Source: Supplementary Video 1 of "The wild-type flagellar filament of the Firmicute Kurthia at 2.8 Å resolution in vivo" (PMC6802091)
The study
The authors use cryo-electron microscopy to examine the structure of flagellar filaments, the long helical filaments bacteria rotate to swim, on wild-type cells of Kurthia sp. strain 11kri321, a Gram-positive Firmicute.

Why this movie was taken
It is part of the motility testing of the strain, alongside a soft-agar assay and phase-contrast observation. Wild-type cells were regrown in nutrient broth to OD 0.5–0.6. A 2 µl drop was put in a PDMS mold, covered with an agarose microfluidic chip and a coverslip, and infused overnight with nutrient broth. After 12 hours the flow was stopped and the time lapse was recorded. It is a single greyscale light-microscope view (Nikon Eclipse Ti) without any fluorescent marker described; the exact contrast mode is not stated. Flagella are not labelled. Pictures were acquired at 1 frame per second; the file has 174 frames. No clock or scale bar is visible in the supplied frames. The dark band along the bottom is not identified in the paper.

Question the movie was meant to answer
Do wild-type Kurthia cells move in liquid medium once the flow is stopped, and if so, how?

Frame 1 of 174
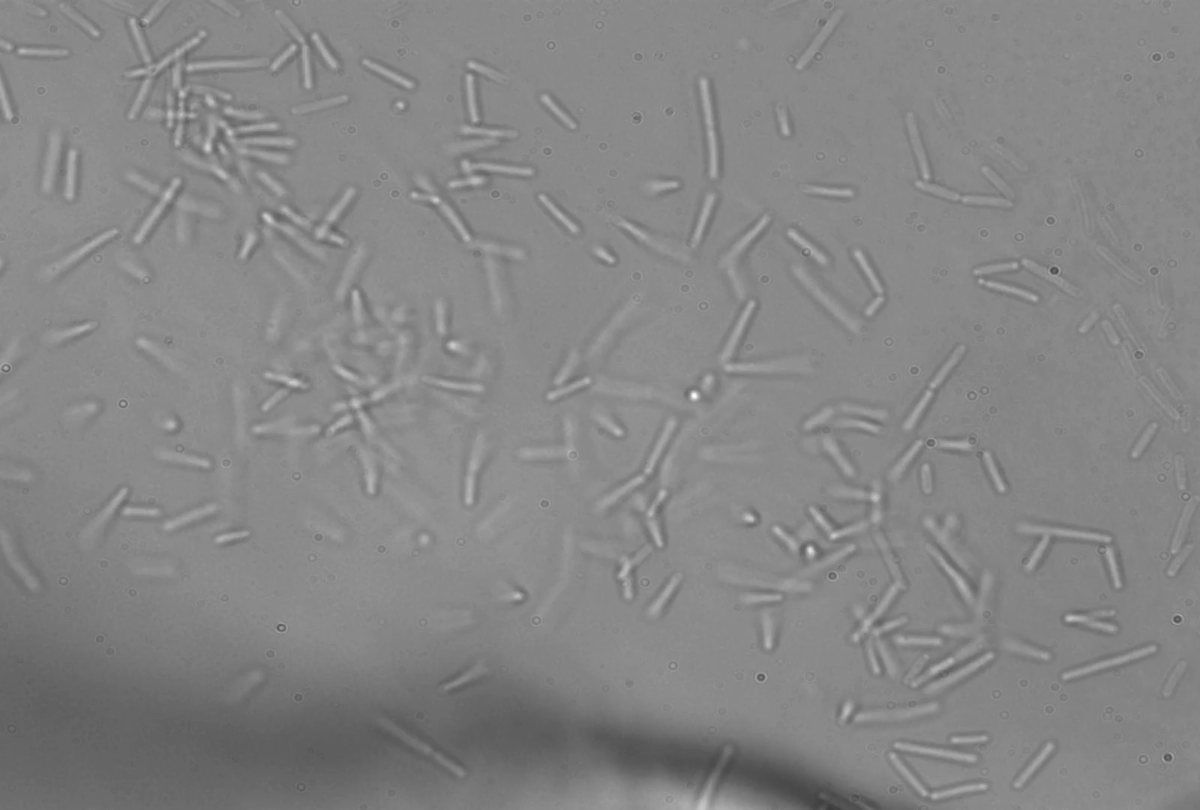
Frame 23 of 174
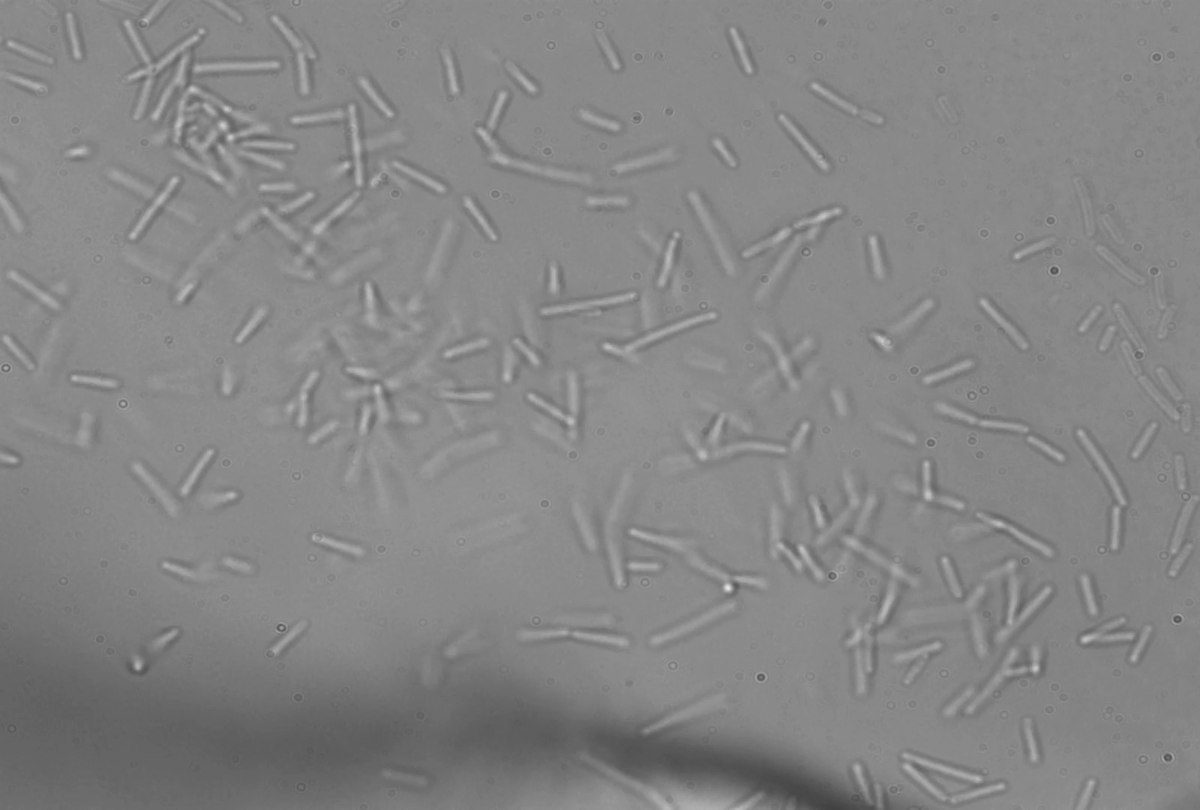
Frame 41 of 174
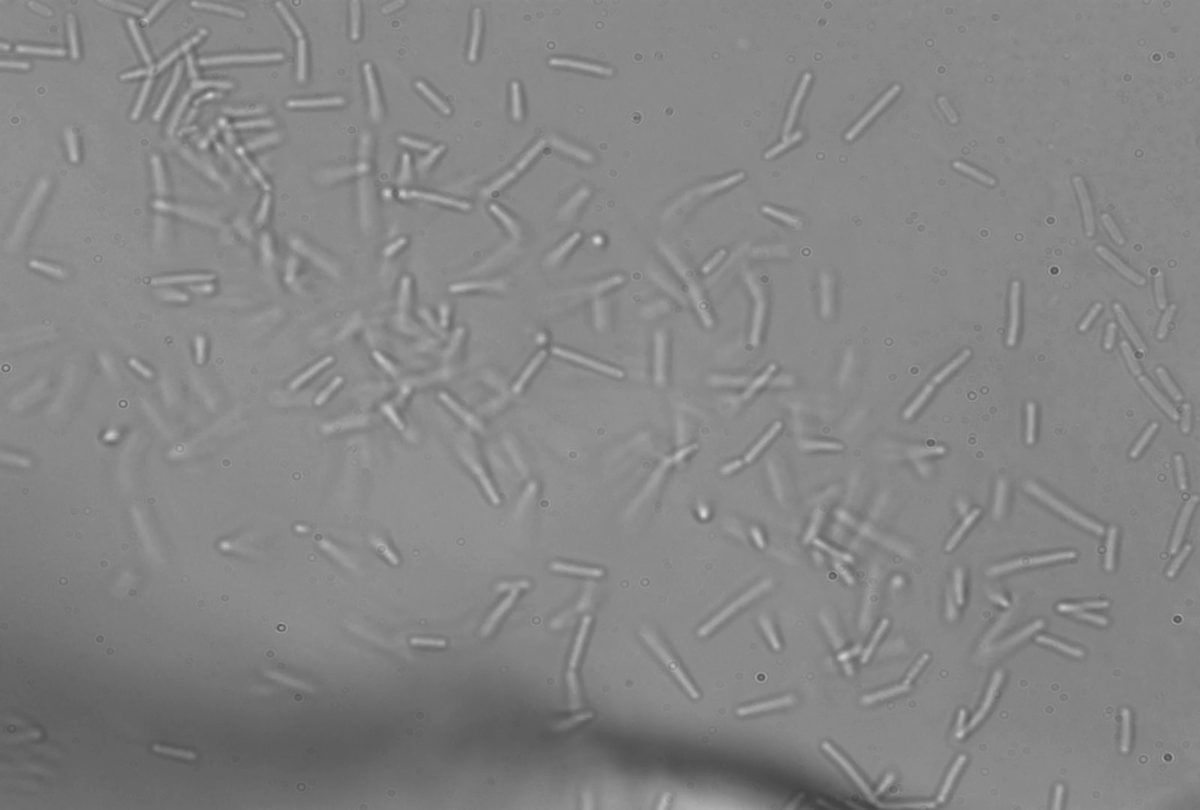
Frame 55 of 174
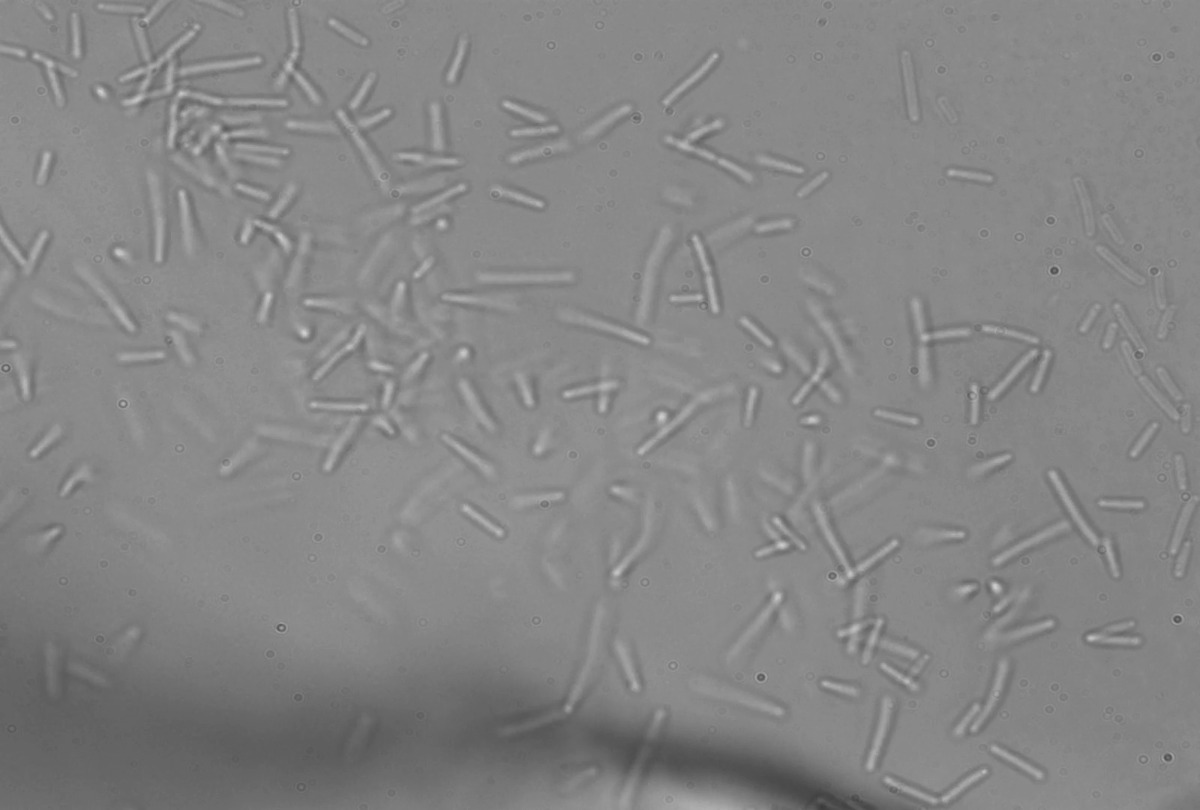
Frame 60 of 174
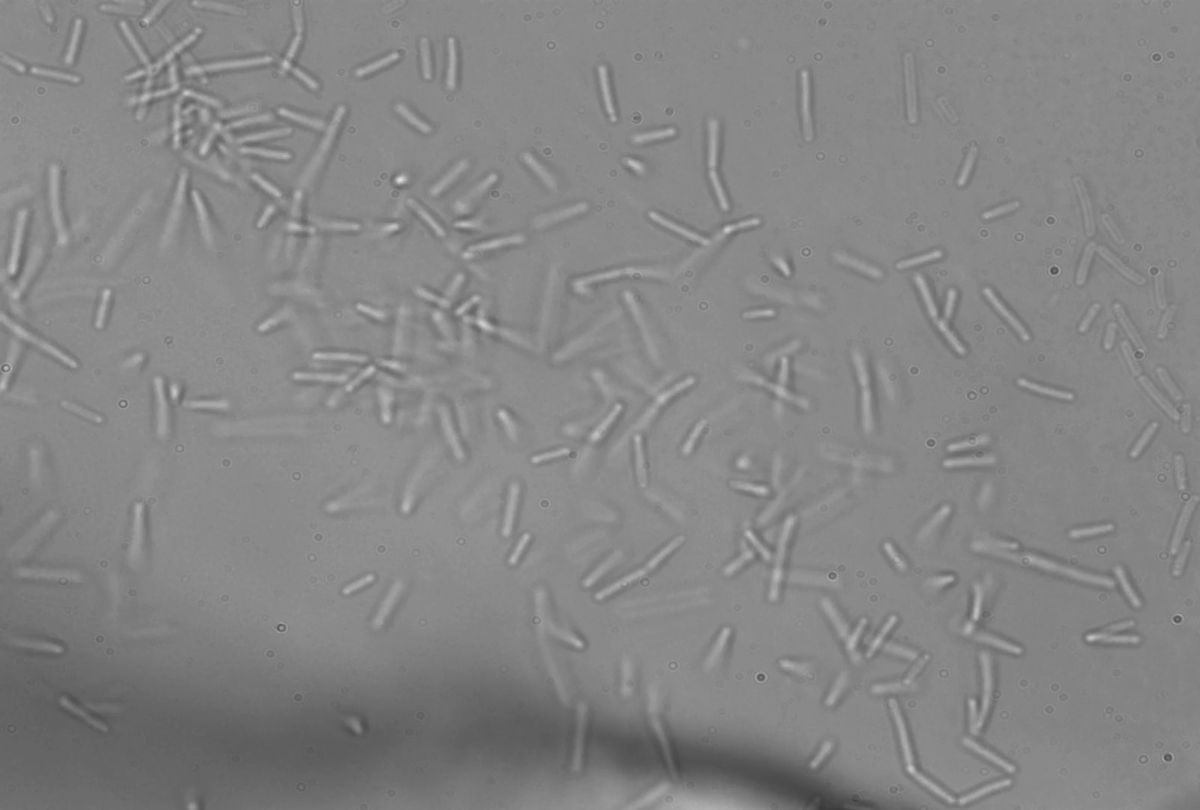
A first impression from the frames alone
Two joined pairs hold very different but nearly constant bend angles, as if their hinges were set. Seen: the narrow V (clear from about frame 10) keeps a small angle even while it creeps away from the pale rods. The open V keeps about 120 degrees to about frame 153 while rotating as a unit. The two-cell chain beside the pale rods has a joint that swings freely. Established knowledge: in snapping division, described mainly in Actinobacteria, one-sided rupture of the outer wall leaves sisters joined at an angle by the remaining wall. Inference: fixed V angles in a Firmicute could reflect an asymmetric, partly cleaved septum, with the loose joint at a later stage. Surface attachment of both arms could also fix the angle, but that fits poorly with pairs that move while keeping it.

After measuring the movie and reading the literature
Two joined bacterial pairs keep fixed bend angles
In a crowd of swimming Kurthia cells, two joined pairs each kept their own bend angle (about 24° and 122°) to within about two degrees for two and a half minutes while being pushed and turned, whereas a third joined pair swung freely.

What could not be tested comes first. No septum or wall was imaged, neither V was seen forming, and there is no second movie, so the cause of the fixed angles is inference throughout.

The observation itself holds for the two named pairs. I fitted two rods to each pair in every frame, starting from widely different angles. The narrow V measured 24.0 ± 1.8° in 133 of 154 frames, while its heading ranged over 56° and its vertex over about 140 x 160 pixels. The open V measured 121.7 ± 3.1° in 118 of 154 frames while turning through 84-91°. One of those frames, 149, is a misfit onto a passing rod; without it the spread is 1.9°. I looked at every excluded frame: where the fit gave another angle, the rods lay off the cells, and the V was not at another angle. Synthetic Vs were recovered to about 1° in 27 of 28 trials, so much of the residual spread is measurement noise. Against perfect constancy, one arm of the narrow V dims at times, which means tilt in depth, and its mean dips by about 2° late on. Only projected angles are measured.

The third named pair, beside the pale rods, is a useful contrast: its joint ranges from 45 to 175° with an SD of 31°. So in the same bath of swimmers, two of three named joints are stiff and one is loose. I first counted the long cell next to the open V as a second loose joint in the same chain. That is withdrawn: gaps open between them, and later the long cell lies across the arm, so it may be only a neighbour.

The best reading is that the stiff joints keep a broad or off-centre piece of division wall. Sticky contact between poles would look the same, above all for the narrow V with its overlapping ends. A one-sided, partly cleaved septum, and the first reader's idea that loose joints are a later stage, remain open.

The source paper uses the movie only to show motility. The nearest work describes V-shaped hinged sisters in Actinobacteria and, among Firmicutes surveyed, snapping only in Staphylococcus and Macrococcus. What is left as new is small: angle constancy over about two and a half minutes in two Kurthia pairs. Wall and membrane dyes at high frame rate, and electron microscopy of the joints, would decide.

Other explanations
1. Adhesive contact between poles or overlapping ends (capsule, wall polymers, flagella): gives a rigid angle without special division; suits the narrow V. No test here excludes it. 35%.
2. Surface attachment of both arms: narrow V's vertex ranges about 150 px and turns 56°, open V turns 84-91°, so fixed attachment is out; the open V's vertex moved only about 40 x 18 px, so attachment at or near its vertex is not excluded, but that alone would not fix its angle. 7%.
3. Chance neighbours or projection: unlikely given constancy through collisions. 3%.
4. Actinobacteria-type snapping: would leave hinged Vs, but 1 frame/s cannot resolve a snap, none was seen, and surveyed relatives separate slowly. 10%.

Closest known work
PMC4999543 (opened), nearest: fast mechanical separation leaves sisters on a one-sided hinge, V-shaped in rod Actinobacteria. Same: hinged V pairs. Differs: among Firmicutes surveyed only Staphylococcus and Macrococcus snap; Sporosarcina ureae and Listeria separate slowly; Kurthia is not in the passages read. Left as new: angle constancy measured over minutes in two moving Kurthia pairs.
PMC4183962 (opened): Kurthia forms long chains; no joint angles.
PMC4148981 (opened): K. senegalensis size and flagella; no joints in passages read.
PMC5660684 (opened): B. subtilis chains break into Y shapes; no joint stiffness.
Other searches gave nothing closer in openly licensed papers.

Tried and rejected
Unconstrained tracking collapsed both arms onto one rod or jumped to the long cell. Two runs returned no result. My first claim of a stiff and a floppy joint in one chain is withdrawn, because the long cell is not shown to be joined. My first count of three floppy joints is cut to one. Angle-heading correlation is weak, 0.17 and -0.14, which does not rule out depth tilt. A bent triplet at frame 140 was a brief encounter.

